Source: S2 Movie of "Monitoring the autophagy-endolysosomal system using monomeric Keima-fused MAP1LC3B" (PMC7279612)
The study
The authors made transgenic mice expressing LC3B, a protein of autophagosome membranes, fused to the pH-sensitive, acid-stable fluorescent protein mKeima. They test whether it can report on the autophagy-endolysosomal system in the animals and in mouse embryonic fibroblasts (MEFs) cultured from them.

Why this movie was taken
It belongs to the live-imaging experiments in which the medium on the cells is exchanged during filming. Here living mKeima-LC3B MEFs were kept in EBSS (starvation medium) for 60 min, then the EBSS was replaced with fresh EBSS, so the type of medium stays the same. The moment of exchange is not stated. Single panel, merged confocal image (Z-stack = 2): green is mKeima excited at 458 nm (neutral pH), red is mKeima excited at 561 nm (acidic pH); overlap looks orange or yellow. The caption gives one image every 5 s; the printed clock runs from 0 to about 5 min 26 s. Scale bar 20 µm.

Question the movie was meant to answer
Does exchanging the medium for the same medium affect the red and green mKeima-LC3B signals, and if so how?

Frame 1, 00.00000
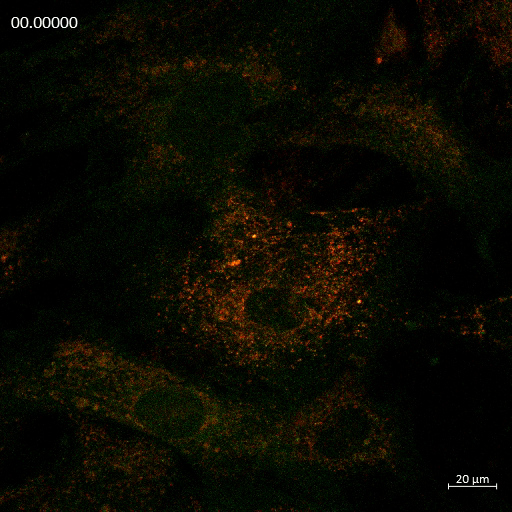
These mouse fibroblasts carry LC3B fused to mKeima, so the reporter follows LC3B from the cytosol into acidic compartments. Normally, soluble LC3B is lipidated onto growing autophagosome membranes; the autophagosomes then fuse with endosomes and lysosomes, and proton pumps (V-ATPase) keep the lumen acidic. The 458 nm signal reports LC3B at neutral pH, and the 561 nm signal reports LC3B delivered into acid, where mKeima survives the proteases. EBSS lacks amino acids and serum, which in other work lowers mTORC1 activity and drives autophagy. Swapping EBSS for fresh EBSS keeps the cells starved, so it tests whether the exchange itself, through flow, temperature, pH or removal of secreted factors, disturbs the reporter.

After an hour of starvation, the central cell holds many small, acid-weighted puncta crowded around its nucleus, as expected for autolysosomes and late endosomes. Its nucleus has only faint, diffuse, mostly neutral signal, consistent with soluble LC3B. A few brighter puncta carry both signals, perhaps autophagosomes that are only partly acidified, or vesicles clustered too closely to resolve. Neighbouring cells are more diffuse with fewer distinct puncta, so reporter level or autophagic load probably differs between cells, although focal height could contribute. One frame cannot show flux; this is the baseline.

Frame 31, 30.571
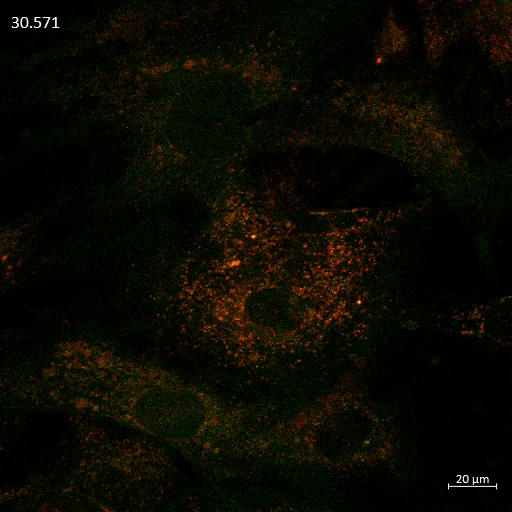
The starved fibroblasts hold their acidic LC3B pool steady over these 30 s. The central cell keeps its dense, acid-weighted puncta around the nucleus, and neither they nor the diffuse, more neutral signal in neighbouring cells shows a sustained shift in balance. mKeima's excitation responds quickly and reversibly to pH, so a broad loss of luminal acidity should already appear as a loss of 561 nm signal. Its absence suggests that V-ATPase pumping is still offsetting proton leak.

The organelles are not frozen. The brightest puncta and the elongated cluster above the nucleus stay almost in place, while the fine puncta between them rearrange modestly. This fits some vesicles being tethered or crowded while others jostle or make short motor-driven runs on microtubules, though individual paths cannot be followed reliably at this spacing.

No abrupt response marks a medium exchange, so this interval mainly extends the baseline. It is also too short to judge new autophagosome formation or flux.

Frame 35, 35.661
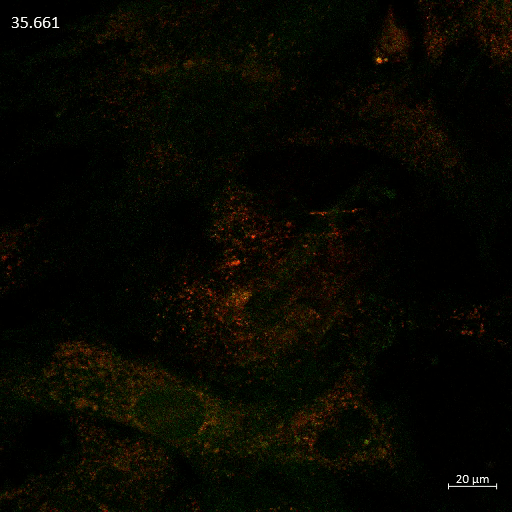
The starved fibroblasts abruptly lose part of their visible LC3B signal within 5 s, and the fresh EBSS probably arrives here. The central, upper-left and upper-right cells all fall to roughly half in both signals, while cells at the top edge and along the bottom keep theirs. That split follows the order of scanning rather than cell borders, so the whole layer probably left focus for only part of this exposure, and the spared cells were recorded before or after it.

In the central cell fine puncta vanish or blur and the nuclear outline fades, while the elongated cluster and other landmarks above and left of the nucleus stay in place. Simple lysosomal alkalinization should trade 561 nm signal for 458 nm signal in the same vesicles. Instead both fall, with only faint neutral-weighted haze at the cell's right side. Five seconds is also too fast for degradation or autophagosome turnover to remove so many vesicles. Flow, pressure on the dish or cooling has more likely shifted the layer.

Some remaining puncta look more acid-weighted, including a formerly dual-signal one, yet a punctum at the tip of a cell protrusion at the upper-right edge gains neutral signal. A uniform pH shift is therefore unlikely, though local acidification remains possible; recovery or persistence should help separate these.

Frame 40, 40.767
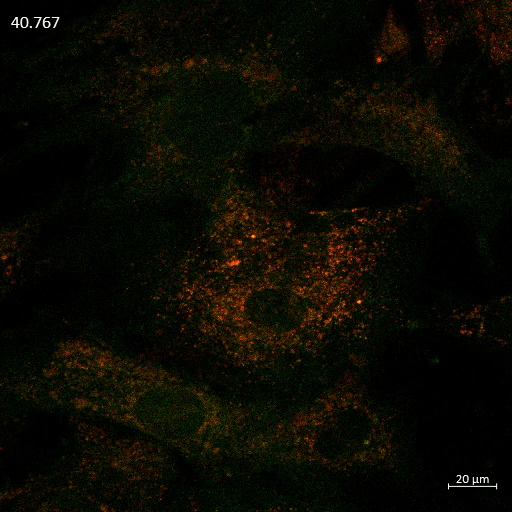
The fibroblasts regain their LC3B puncta within about 5 s, so their acidic vesicles were hidden rather than emptied or destroyed. Dense, acid-weighted puncta again surround a clear nucleus in the central cell, the elongated cluster has stayed in place, and both signals are back within a few per cent of the first 30 s. Making and acidifying that many autolysosomes normally takes minutes, so the layer most likely left the focal plane briefly, as medium flowed past or the dish was touched, and came back.

The dual-signal punctum above the nucleus regains most of its neutral component, while the bright punctum on the upper-right protrusion loses most of its own. These opposite reversals weaken the local acidification I left open. Movement between the 458 and 561 nm exposures could mimic such pH changes, although a brief local pH shift is not excluded.

The upper-left and upper-right cells recover together with the central one, and the lower cells are unchanged, as expected if one movement of the whole layer caused the loss. No general loss of luminal acidity is evident; a slower response needs later frames.

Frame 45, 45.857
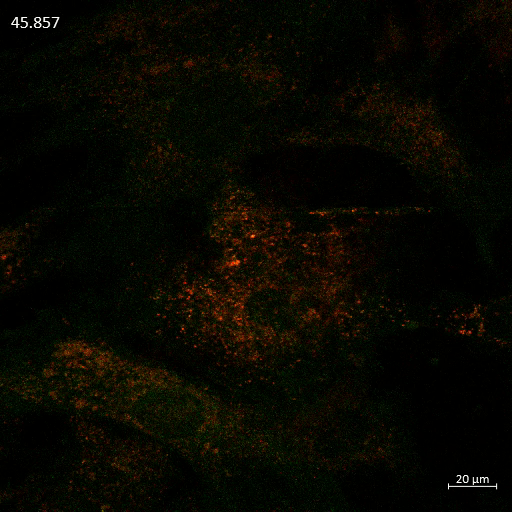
The starved fibroblasts are displaced again, and this time nearly the whole layer is affected. The central cell loses or blurs its fine LC3B puncta mainly to the right of the nucleus, the lower-right cell's nuclear outline and surrounding vesicles almost vanish, and the upper cells dim. The protrusions reaching in at the upper-right edge fall to about a third of their 561 nm signal. Tilt or drift of the dish or layer relative to focus explains more than one cell flexing.

Thin peripheral regions stay visible or sharpen: puncta extend along the central cell's straight upper margin and appear toward its right neighbour. Nuclear haze fades in the upper-left and lower-left cells, so the imaged plane probably now lies closer to the substrate, where nuclei contribute less.

Proton leak should raise the 458 nm signal as the 561 nm signal falls, but both drop. The 458 nm signal of the central cell's puncta drops more (about 26% against 16%), so they look more acid-weighted, and other cells' puncta do too. That could be a brief acidification, or the two excitations losing focus unequally; the punctum above the nucleus lost neutral signal at 35.661 as well.

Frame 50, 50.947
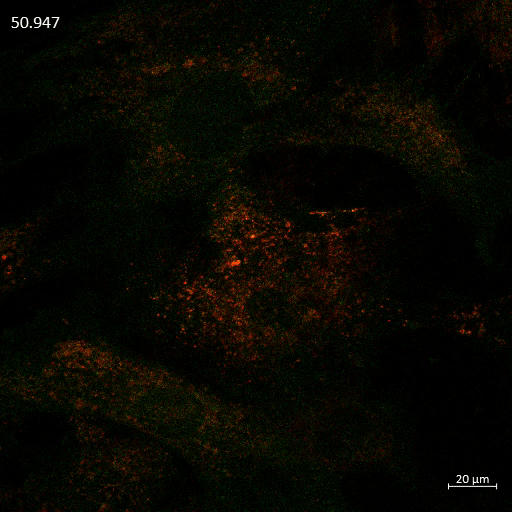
The starved fibroblasts are still shifting relative to the imaged plane, and their acidic LC3B vesicles persist. The upper-left cell regains a clearer nuclear outline and brighter puncta, while the central cell loses fine puncta below and to the right of its nucleus. Gains on one side and losses on the other fit continuing tilt or uneven flexing, so my suggestion that the plane had moved closer to the substrate cannot hold across the whole field.

One protrusion at the upper-right edge behaves differently. Only a sliver of it remains although the protrusion beside it partly returns, so this one may be pulling away or lifting off in the flow rather than just leaving focus.

The elongated cluster and the vesicles above the central nucleus stay in place. The central cell's puncta are now about a fifth more acid-weighted than before the disturbance, because their 458 nm signal has fallen by about a third and their 561 nm signal by only a fifth. Loss of cytosolic haze adds to this but cannot be all of it, since the shift remains when local haze is discounted. Mild acidification and unequal focus of the two excitations both remain possible. No trade of 561 for 458 nm signal appears, so fresh EBSS has not visibly collapsed luminal acidity.

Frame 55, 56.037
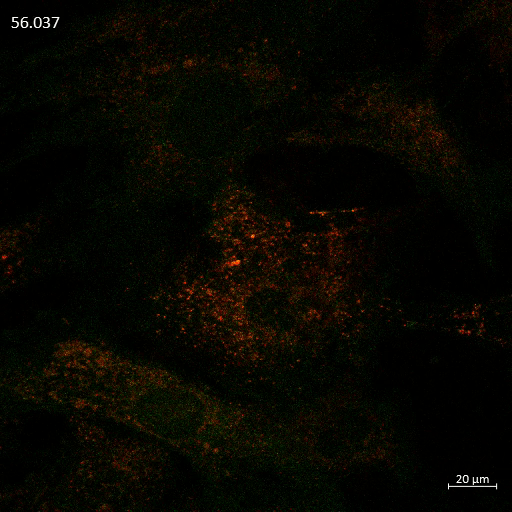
The acidic LC3B vesicles persist while the fibroblast layer keeps shifting in height. The lower cells partly brighten while both upper cells fade, and the central cell changes little, with only a slight return of fine puncta beside its nucleus. These opposite changes fit tilt or uneven flexing better than loss of vesicles.

The protrusion that was shrinking at the upper-right edge has now disappeared. Its neighbour also dims here, so focus may still contribute, and its return or absence later will tell.

The puncta stay about a fifth more acid-weighted than before the disturbance, and this now shows in the upper, central and lower-left cells alike. Their neutral signal falls without a 561 nm gain, which fits unequal loss of focus as well as a mild, shared acidification. The opposite change, general lysosomal alkalinization, remains unsupported.

In the thin region beside the central cell, a neutral-weighted patch about 3.5 µm across is still visible, dimmer than at the start. It has been there from the first frame and is too large for a typical autophagosome, so it may be debris or a bit of cell process carrying unacidified reporter.

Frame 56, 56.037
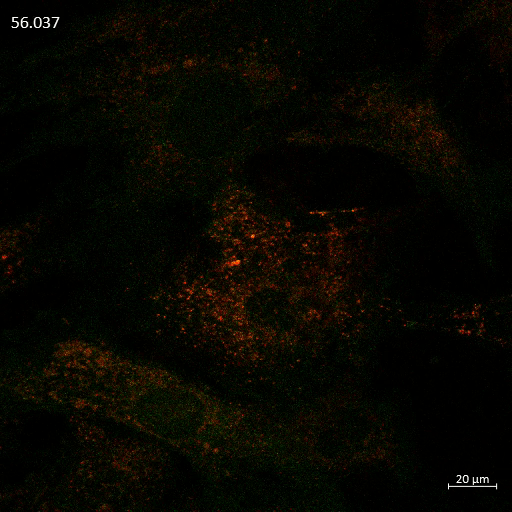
The fibroblasts give no new information here: the clock still reads 56.037, and even the fine speckle in and between the cells is the same, so this is the same exposure repeated rather than 5 s of unchanged biology. The acid-weighted LC3B puncta around the central nucleus, the elongated cluster above it and the neutral-weighted patch in the thin region to its right all match because they were recorded once.

Their sameness therefore cannot count as evidence that the vesicles stayed acidic, that the layer stopped shifting, or that the missing upper-right protrusion is truly gone. Whether the fresh EBSS slowly changes luminal pH, and whether the cells settle back to their earlier height, still has to be judged from later time points.

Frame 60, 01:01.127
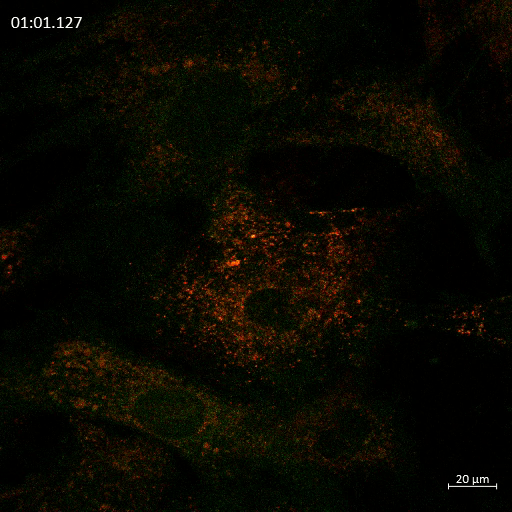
The fibroblasts come back toward the imaged plane, and their acidic LC3B pool comes back with them. Both signals rise in the central, upper-left, upper-right, lower-left and lower-right cells together, whereas earlier gains in one cell came with losses in another. The central cell's acid-weighted puncta become crisper around and to the right of its nucleus, probably as the layer relaxes after the disturbance. The cluster above the central nucleus stays acid-weighted, so about 25 s after the first disturbance there is still no sign of lasting proton leak or vesicle loss.

The recovery is unequal, however. The central cell's puncta regain about 94% of their earlier 561 nm brightness but only about 83% of their 458 nm brightness, so they remain somewhat more acid-weighted. A mild, shared acidification, or a focus difference between the two excitations, could explain this.

The upper-right protrusion stays absent while its neighbour reappears, so it has probably retracted or been lifted away by the flow. The neutral-weighted patch beside the central cell persists in the same place.

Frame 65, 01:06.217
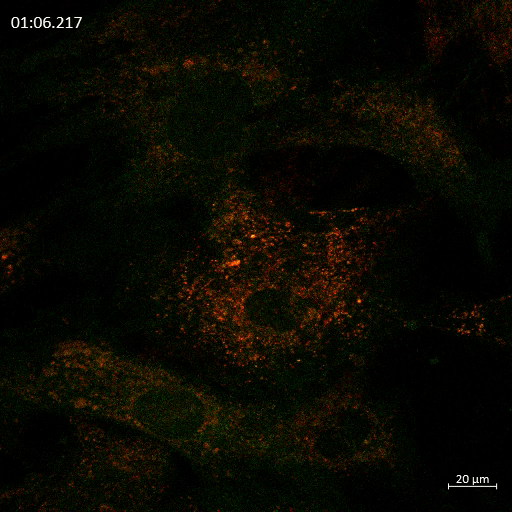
The fibroblasts keep returning toward their earlier height, and their LC3B vesicles remain acid-weighted. Both signals rise again in all the larger cells, the central cell's nucleus shows a clearer outline and the lower-right nucleus becomes distinct. The return is not complete: the lower-right cell and the right side of the central cell are still a little dimmer than before the disturbance.

The elongated cluster holds its place, and no vesicle population trades 561 nm for 458 nm signal. About 30 s after the first disturbance, sustained lysosomal alkalinization remains unsupported. The central cell's puncta are still slightly more acid-weighted than at the start, but less than 5 s ago, so whatever lowered their 458 nm signal is wearing off.

One punctum at the central cell's right edge brightens in both signals. It sits where an equally bright one sat before the disturbance, so it is most likely the same vesicle or tight cluster coming back into the slice rather than a new autophagosome. The neutral patch in the thin region also brightens, again without moving.

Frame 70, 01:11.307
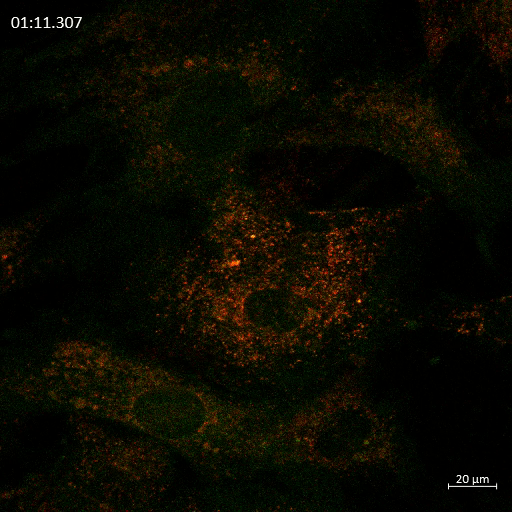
The starved fibroblasts are now close to their earlier brightness, and their acid-weighted LC3B pool persists, so the disturbance is waning. The central cell keeps its puncta around the nucleus and its elongated cluster in place, with 561 nm signal fully recovered and 458 nm signal still about 5% short. The remaining acid-weighted shift is therefore small. Because it outlasts the obvious blur it is not simply dimming, but a slight focal offset between the two excitations is as likely as a real pH change.

The punctum at the central cell's right edge keeps both signals, consistent with a real vesicle or tight cluster. The neutral-weighted spot beside the lower-right nucleus is conspicuous again after dimming during the displacement; it was there before the disturbance, so it is not a newly formed autophagosome.

The upper-right protrusion is still missing although its neighbour has nearly recovered, so its loss looks permanent, probably a retraction or detachment provoked by the flow. About 35 s after the first disturbance, no vesicle population has traded 561 nm for 458 nm signal, which argues against sustained alkalinization.

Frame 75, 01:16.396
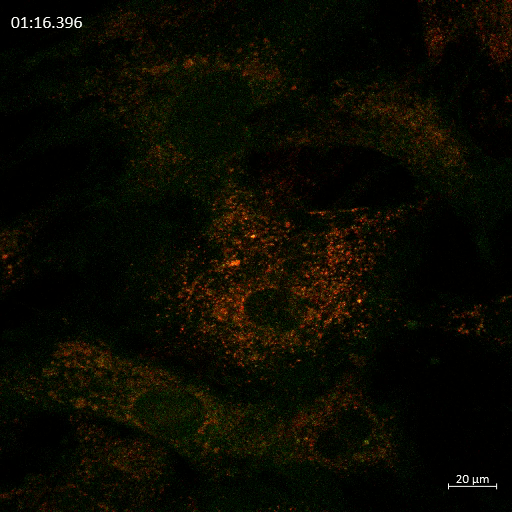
The starved fibroblasts hold their LC3B vesicle pool through a second quiet interval, which strengthens the view that the mechanical disturbance is waning. The central cell's elongated cluster, the dual-signal punctum above it and the one at its right edge all keep their places and approximate balance. The fine puncta between them rearrange only slightly, consistent with local jostling or short transport steps that 5 s sampling cannot follow.

Neutral nuclear haze in the lower-left and upper-left cells is back to its level before the disturbance. The central cell's puncta are now only about 2% more acid-weighted than at the start, so the brief excess is almost gone and was not the beginning of stronger proton pumping.

The neutral-weighted spot beside the lower-right nucleus persists. It could be an unacidified autophagosome or a small LC3B aggregate; later acidification would favour the former. About 40 s after the first disturbance, acidic vesicles still show no general shift toward neutral signal.

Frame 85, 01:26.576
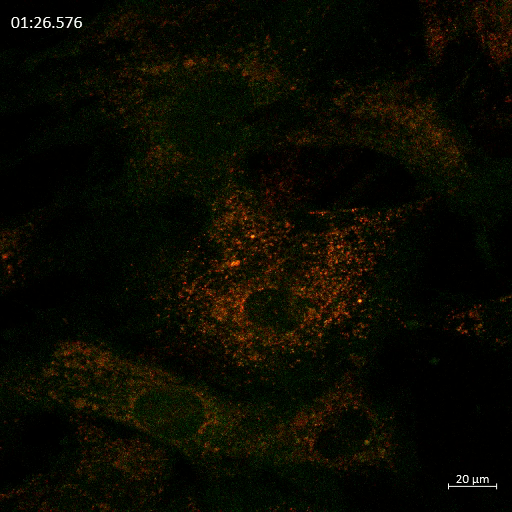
The starved fibroblasts stay quiet for another 10 s and keep their acidic LC3B vesicles about 50 s after the first disturbance. The central cell's puncta are back to their original number, brightness and acid-to-neutral balance. The acid-weighted shift that came with the displacement has therefore reversed, and any lasting chemical effect of fresh EBSS on luminal pH is too small to see.

The elongated cluster keeps its place and lobed outline, which supports several crowded vesicles rather than one long organelle.

The neutral-weighted spot beside the lower-right nucleus persists, perhaps with slightly more 561 nm signal. That could be early acidification of an autophagosome, but the change is within frame-to-frame variation. To the left of the same nucleus, an acid-weighted area several micrometres wide is brighter than in the first 30 s; it may be autolysosomes clustering, or the slice now lying slightly differently in this cell. The neutral patch beside the central cell stays where it was.

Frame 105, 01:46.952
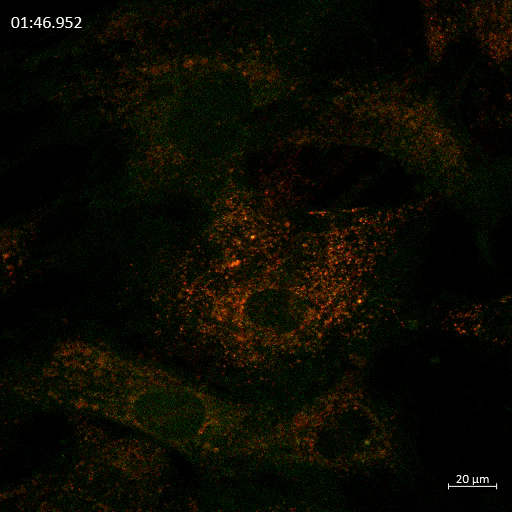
The starved fibroblasts stay quiet for another 20 s and keep their LC3B in acidic vesicles, about 70 s after the first disturbance. The central cell's acid-weighted puncta still crowd around its nucleus at an unchanged balance, with only small local rearrangements. V-ATPase pumping is therefore probably still balancing leak in fresh EBSS. The elongated cluster keeps its place, which gives no support for fission.

To the left of the lower-right nucleus, the acid-weighted area brightens further into a distinct rounded body about 6 µm wide, nearly half again as bright at 561 nm as before the disturbance, with much less change at 458 nm. Autolysosomes could be gathering or fusing there. This cell as a whole is also brighter, so a better-placed slice may explain part of it.

In the right neighbour, a bright acid-weighted punctum separates from its vesicle cluster and starts toward the central cell. The neutral-weighted spot beside the lower-right nucleus stays put without becoming clearly more acid-weighted, so my suggestion of early acidification gains no support. A stable aggregate or a not-yet-fused autophagosome both remain possible.

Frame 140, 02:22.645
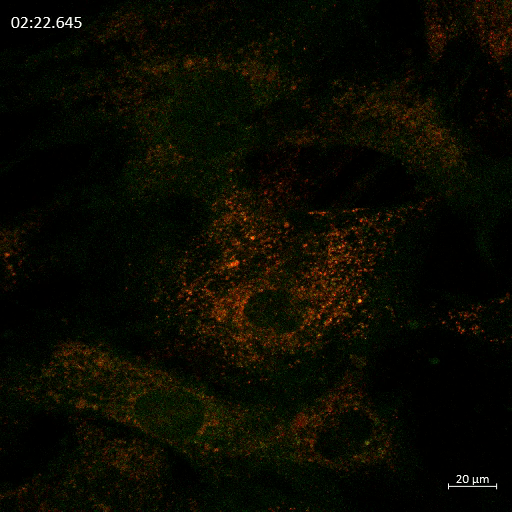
The starved fibroblasts keep their LC3B in acidic vesicles for another 35 s, now nearly 1 min 50 s after the first disturbance, so fresh EBSS has still produced no visible collapse of luminal pH. The central cell's puncta jostle around fixed landmarks, including the elongated cluster. Total signal is lower by a per cent or two in the 561 nm channel, which fits drift or mild bleaching better than proton leak.

The acid-weighted punctum that left the right neighbour's cluster has moved about 5 µm toward the central cell, roughly 0.15 µm per second. Such steady, one-way movement is best explained by transport along a thin process, since a change of focus would not carry one vesicle past its stationary neighbours. The motor and track are not visible here.

The neutral patch beside the central cell and a second one beyond it have been present since the first frame and have hardly moved. They are more likely debris, or fixed bits of cell process carrying unacidified reporter, than autophagosomes. The dual-signal punctum above the central nucleus looks less neutral-weighted, but its balance has fluctuated before.

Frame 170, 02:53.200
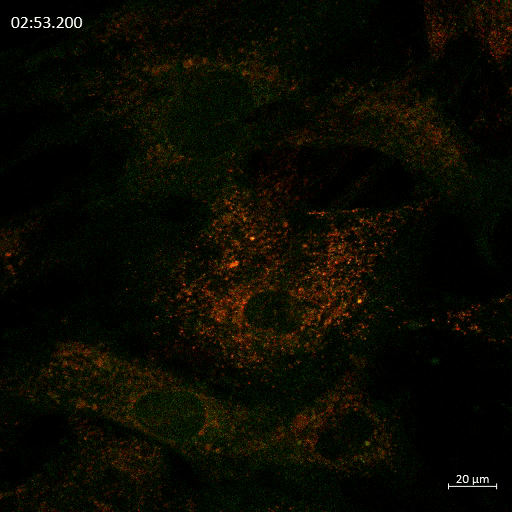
The starved fibroblasts keep their acidic LC3B pool for another 30 s, about 2 min 20 s after the first disturbance, so V-ATPase pumping probably still matches proton leak in fresh EBSS. The central cell's fine puncta jostle around a clear nucleus while the elongated cluster stays put, and no vesicle population trades 561 nm for 458 nm signal.

The punctum above the central nucleus again carries a visible neutral component, so its dip last time was probably only fluctuation. The puncta at the cell's right edge and beside the lower-right nucleus also keep their neutral signal; if they are autophagosomes, they show no clear sign of acidifying yet.

In the thin region toward the right neighbour, the travelling acid-weighted punctum advances another 4–5 µm and then slows. It keeps its acid-weighted balance on the way, so it behaves like an autolysosome or late endosome being carried, not like an autophagosome maturing. In other cells a minority of lysosomes make such long runs on microtubules while most stay near the nucleus (PMC8938454).

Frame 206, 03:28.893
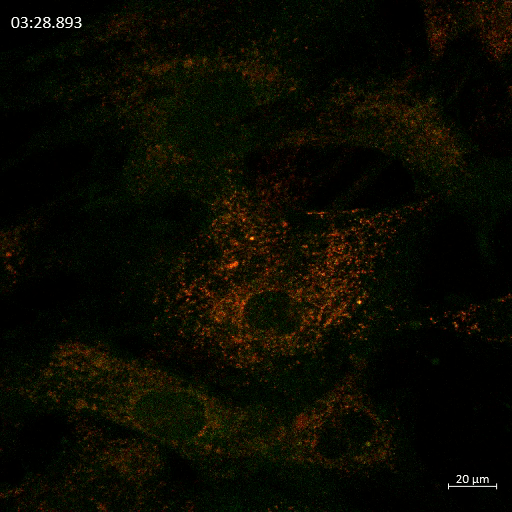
The starved fibroblasts keep their LC3B in acidic vesicles for another 35 s, nearly 2 min 55 s after the first disturbance, with still no sustained trade of 561 nm for 458 nm signal. Substantial proton leak should have built up by now, so V-ATPase pumping probably still holds luminal pH. The central cell's fine puncta jostle locally around a fixed elongated cluster, without an obvious net move toward or away from the nucleus.

The right tip of the central nucleus disappears behind acid-weighted puncta, so its outline looks shorter and rounder, while its main body keeps its size. Vesicles crowding over the tip, a small change of nuclear shape or a height change there could each do this.

In the thin region beside the central cell, the travelling punctum is now paused, moving less than 1 µm, and a second one follows behind it. Pausing is common for vesicles carried by motors. The dual-signal puncta above the central nucleus and at the cell's right edge persist, and the neutral-weighted spot beside the lower-right nucleus keeps both brightness and balance as it shifts slightly with its cell, so autophagosome maturation remains unshown.

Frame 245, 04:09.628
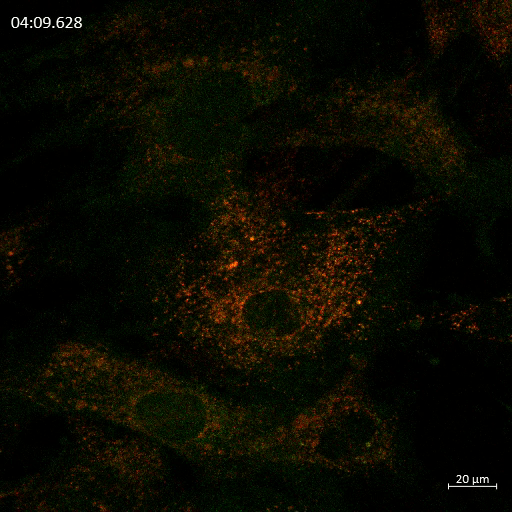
The starved fibroblasts keep their LC3B in acidic vesicles for another 40 s, just over 3 min 30 s after the first disturbance, and no population trades 561 nm for 458 nm signal. If the exchange came with that disturbance, it has produced no lasting loss of luminal acidity that this movie can resolve. The central cell's fine puncta keep rearranging locally around its fixed elongated cluster, and its nucleus keeps the rounder outline.

The acid-weighted punctum in the thin gap resumes its journey and covers about 5 µm, reaching the stationary neutral patch beside the central cell, with the second one close behind. Run, pause and run in the same direction argues for transport along a process rather than height drift. Because the process itself is too thin to see, I cannot tell whether the motors pull the vesicles or the process carries them as it extends.

The dual-signal puncta keep their neutral component within their usual fluctuation, so acidification is not established. The neutral-weighted spot beside the lower-right nucleus is unchanged; an aggregate or unfused autophagosome remains possible.

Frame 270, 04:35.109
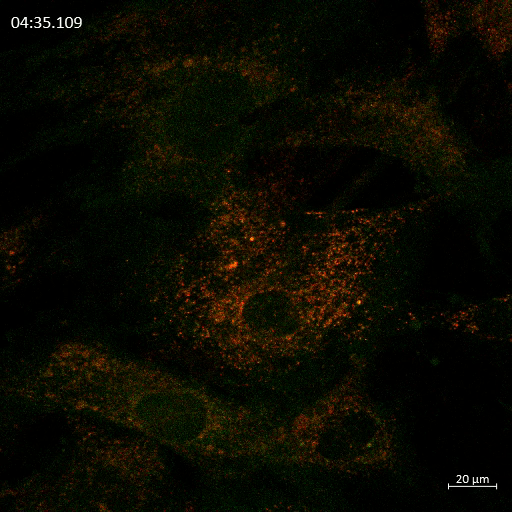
The starved fibroblasts keep their LC3B in acidic vesicles for another 25 s, now about 4 min after the first disturbance, and again no population trades 561 nm for 458 nm signal. The central cell's fine puncta rearrange locally around the fixed elongated cluster, with no obvious net movement toward or away from the nucleus, so acid retention probably still reflects V-ATPase pumping matched to leak.

The travelling acid-weighted punctum moves on by about 3 µm, passing beside the neutral patch without slowing or taking up its signal. The patch stays behind, so the two are probably separate objects at slightly different depths, and nothing shows fusion between them.

The dual-signal puncta above the central nucleus and at the cell's right edge persist. The neutral-weighted spot beside the lower-right nucleus keeps its brightness and balance while its cell shifts slowly, which shows neither acidification nor loss of an autophagosome.

